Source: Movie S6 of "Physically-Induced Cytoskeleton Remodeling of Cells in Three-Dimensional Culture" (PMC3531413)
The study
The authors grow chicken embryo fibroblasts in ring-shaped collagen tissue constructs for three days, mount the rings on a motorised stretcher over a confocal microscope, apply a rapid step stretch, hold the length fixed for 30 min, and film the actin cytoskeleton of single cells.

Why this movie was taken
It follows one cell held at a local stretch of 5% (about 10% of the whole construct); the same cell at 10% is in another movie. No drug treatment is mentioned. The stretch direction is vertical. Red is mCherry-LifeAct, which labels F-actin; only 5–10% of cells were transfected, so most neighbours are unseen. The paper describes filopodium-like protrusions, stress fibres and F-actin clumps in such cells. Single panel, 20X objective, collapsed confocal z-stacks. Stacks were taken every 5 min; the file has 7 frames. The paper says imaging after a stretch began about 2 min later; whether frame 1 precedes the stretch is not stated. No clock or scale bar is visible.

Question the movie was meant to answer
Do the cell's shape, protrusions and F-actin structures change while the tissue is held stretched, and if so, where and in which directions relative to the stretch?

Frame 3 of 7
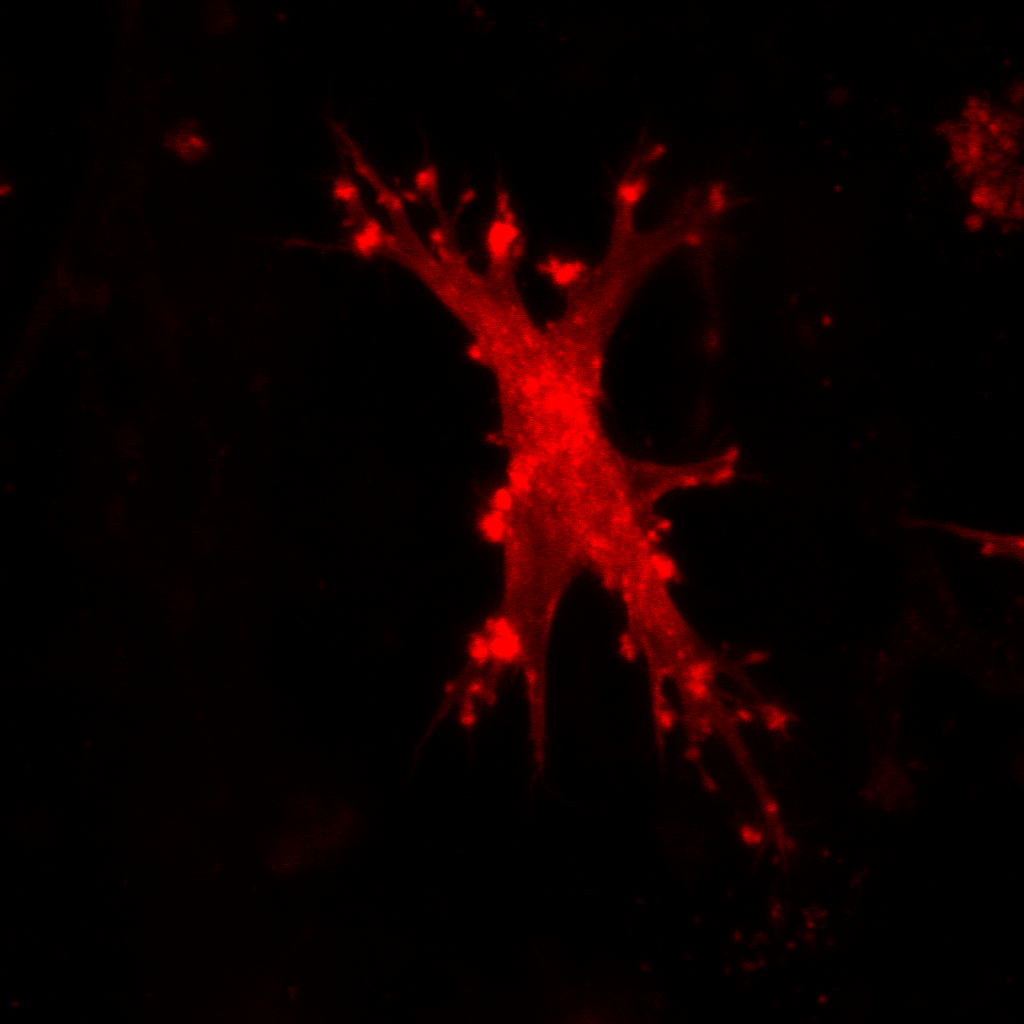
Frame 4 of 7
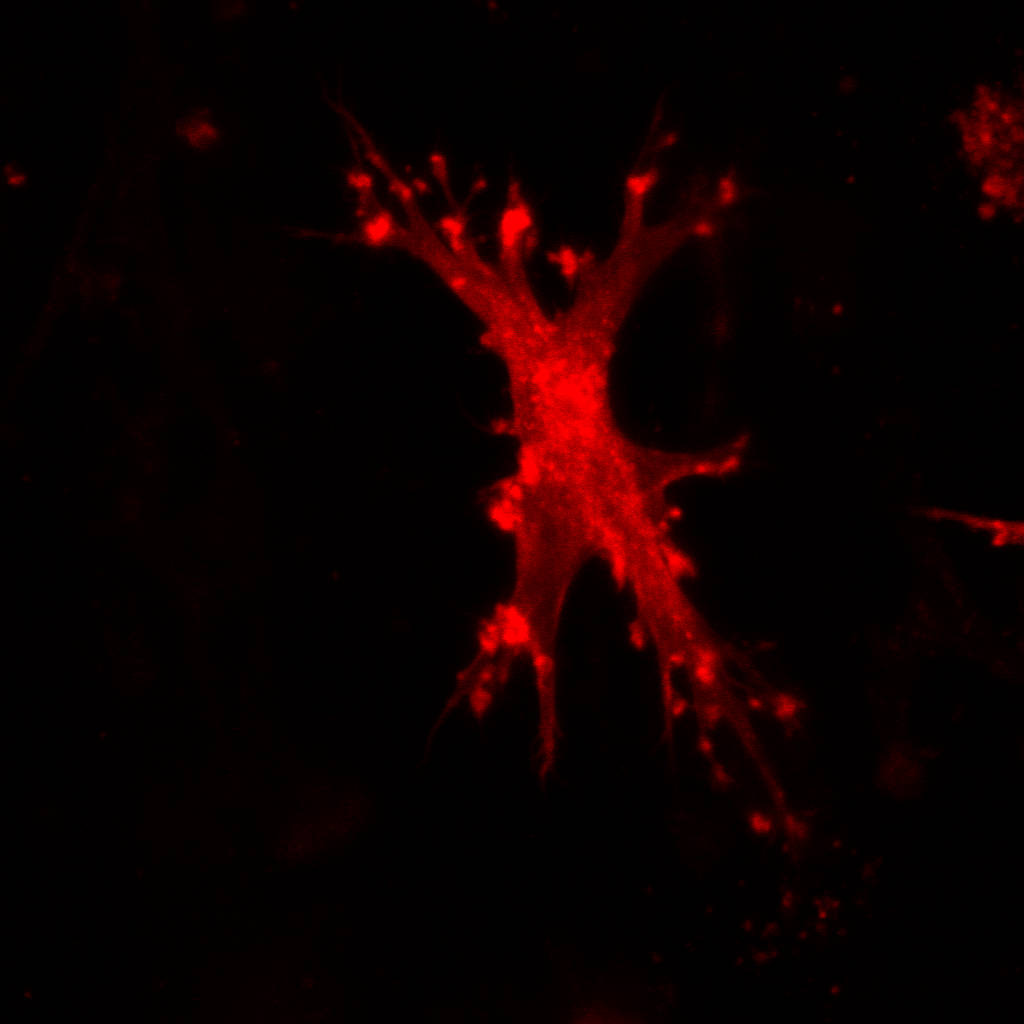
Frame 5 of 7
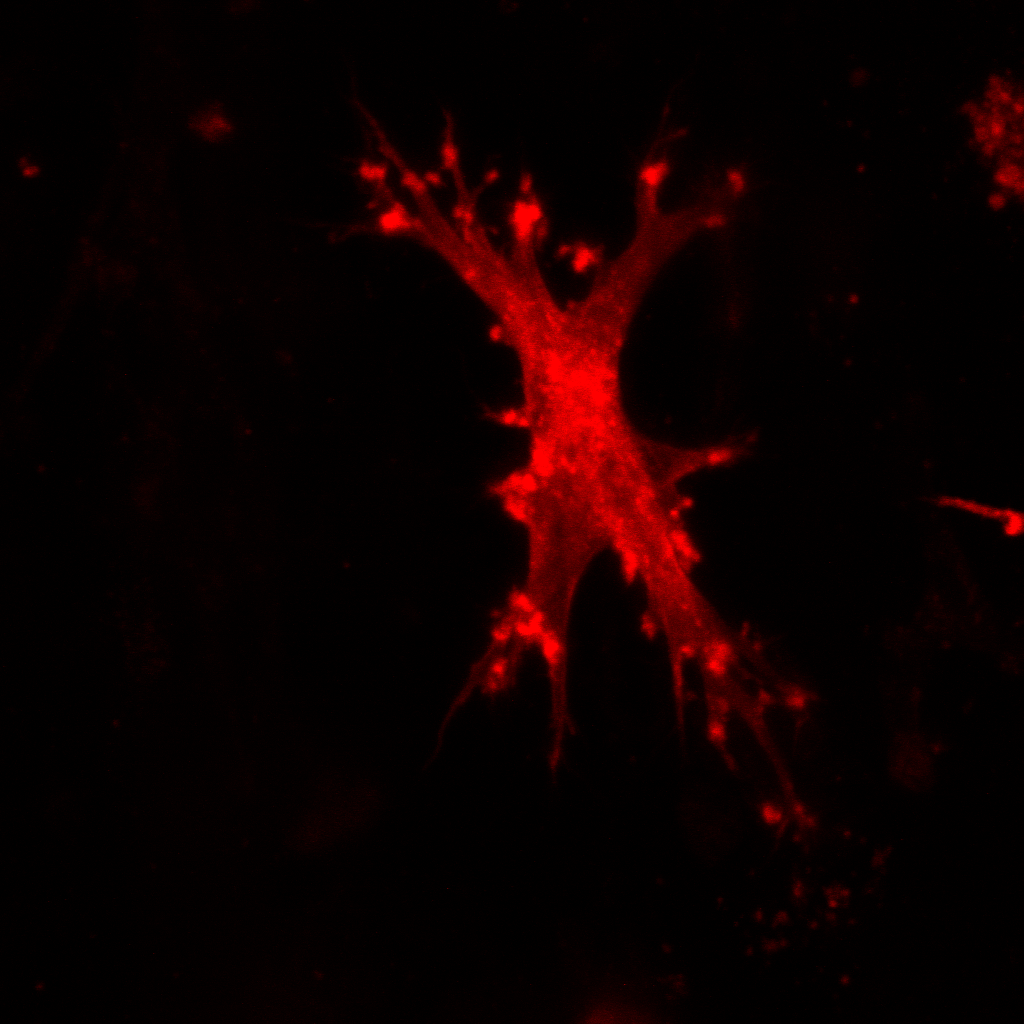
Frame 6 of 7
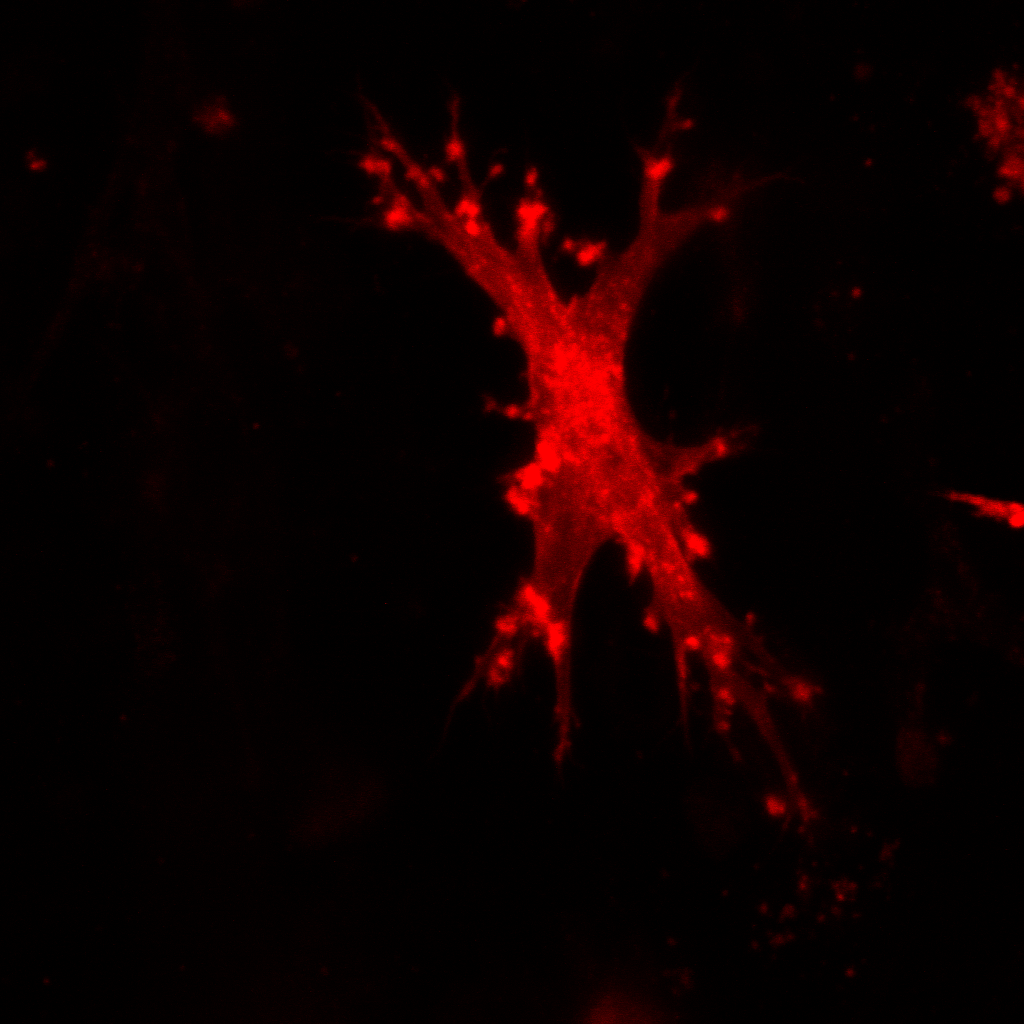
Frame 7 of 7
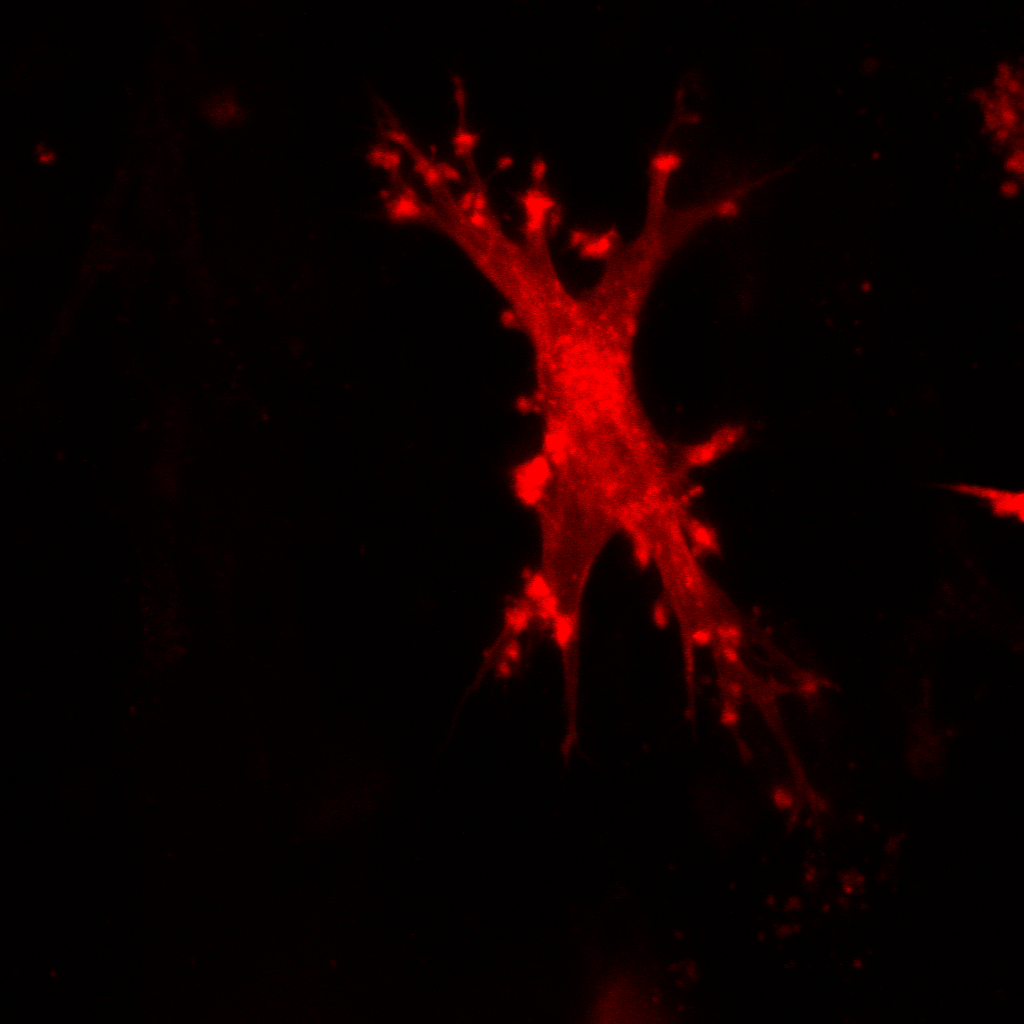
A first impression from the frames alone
F-actin clumps change in step with the processes beside them, as if acting as local actin reservoirs. Seen: at frames 5–6 the distal clump on the lateral branch fades where a fine process now reaches outward, and that process extends further by frame 7. On the opposite upper arm a fine process lengthens roughly along the stretch from beside a clump (5–7). Established: protrusions can draw on polymerised actin delivered by flow or on a local monomer pool released by disassembly. Inference: clumps may be reversible stores that supply growing processes and take actin back from shrinking ones, rather than debris from a torn network. The coincidences are few, and depth changes or chance could produce them.

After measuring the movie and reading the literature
Actin clumps show no consistent trade with processes
In one stretched fibroblast a bright actin clump vanished as a thin process appeared beside it, but the other process named by the first reader grew while its clump also brightened, and the idea that clumps feed processes is already the source paper's own proposal.

What is missing first: no measurement here follows actin from a clump into a process, and the z-stacks are not available. The reservoir mechanism is untested.

A fibroblast in a stretched collagen ring carries bright F-actin clumps at the bases and tips of thin processes. The first reader saw two coincidences between clumps and processes and proposed that clumps are local actin stores.

The lateral event is real. With drift removed, the distal clump holds 31-40 thousand grey units in frames 1-5 and about 10 thousand in frames 6-7, unsaturated; a fine process reappears in frame 6 and extends in frame 7. Their frame-to-frame changes are opposite (r -0.67 to -0.79, nominal p 0.007-0.02), which speaks for the reader, but the pair was selected for looking so and one step dominates. Against it, a process of similar length coexisted with the full clump in frame 1, both fall from frame 4 to 5, and the late process runs back to a second, uncorrelated clump. The faint fan around the lost clump dims too while shafts hold, so remodelling or depth change is plausible.

The axial process does lengthen along the stretch, but its clump dims when the process is shortest and brightens as it grows: 0 of 6 steps are opposite. Its coupling is significant only for changes and only with larger discs. A third, partly saturated pair also moves together. So 1 of 3 pairs is opposite.

Across 38 sites in this cell, clump change does not oppose change in surrounding processes more than in shuffled pairs (r +0.04, sd 0.08), and a modest synthetic trade-off would have been detected. S3 and S4 agree. S7 and S5 show no trade-off but are weak tests. Unstretched S2 gives a weak negative value that fades with larger discs. The test uses projections and ignores stress fibres, so rare or distant exchange is not excluded.

The hypothesis is the source paper's. Abstract, Results and Discussion describe reservoirs that grow near retracting and shrink near extending protrusions, and its model assumes them (Fig. 1). I found examples but no paired measurement. Neuronal actin waves give a parallel caution.

Conclusion: observation partly confirmed, 1 of 2 coincidences in the direction claimed; reservoir reading not supported in this cell; idea already in print. Photoconverting one clump and filming every few seconds would decide it.

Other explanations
1. Local reservoir: clump actin feeds the process. For: timing at A and its opposite changes; the authors' S4 example; S2's weak negative r. Against: axial and E pairs move in step; whole-cell null in S6, and in S3 and S4; B, which the process reaches, is uncorrelated. About 0.1 as a rule in this cell; about 0.2 for event A alone. Untested: transfer.
2. Depth or focus loss of A. For: fan and strand fade to 0.52 and 0.59, the cell drifts. Against: A falls further (0.17) and shafts and B hold. About 0.25, overlapping with the best explanation; untestable without z-stacks.
3. A merges into B or is drawn out into the process. For: B gains 9.1k as A loses 22.9k; the process crosses A's neighbourhood. Against: no intermediate seen. About 0.2, cannot be decided at 5 min.
4. Bleaching, saturation, repeated frames: rejected for A and B. Saturation does affect clump E.

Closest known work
PMC3531413 (source, opened): same proposal, same cells and movies; it gives examples, without a paired clump-process measurement in what I read. It is the nearest. PMC5741660 (opened, passages): neuronal actin waves do not boost neurite growth, and wave frequency is negatively related to advance; different cell and structure, similar caution. PMC4381785 (search abstract only, not opened): actin patches seed filopodia in neurons; would fit clumps at process bases; different cell. PMC2652108 (search abstract only): treadmilling supplies a G-actin pool in lamellipodia; no clumps. PMC2917357, PMC7203149 (search openings only): stretch remodels F-actin; no clump-process pairing in the openings. Left as new: only a small quantitative check, null in one cell, of the paper's claim.

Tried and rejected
Sector-connected tip tracking lost thin processes and was replaced by corridor tracing at three thresholds. First whole-cell test gave no output, rerun. S2's anticorrelation not accepted because it fades with larger discs. S3, S7 and S5 positive correlations (p 0.04, 0.011, 0.025 or less) not accepted as evidence of coupling: movie-wide motion, compression or misregistration could produce them, and S6 does not show it. Literature identifiers in my first draft that matched no search result were removed. S1 not opened (movie limit reached).

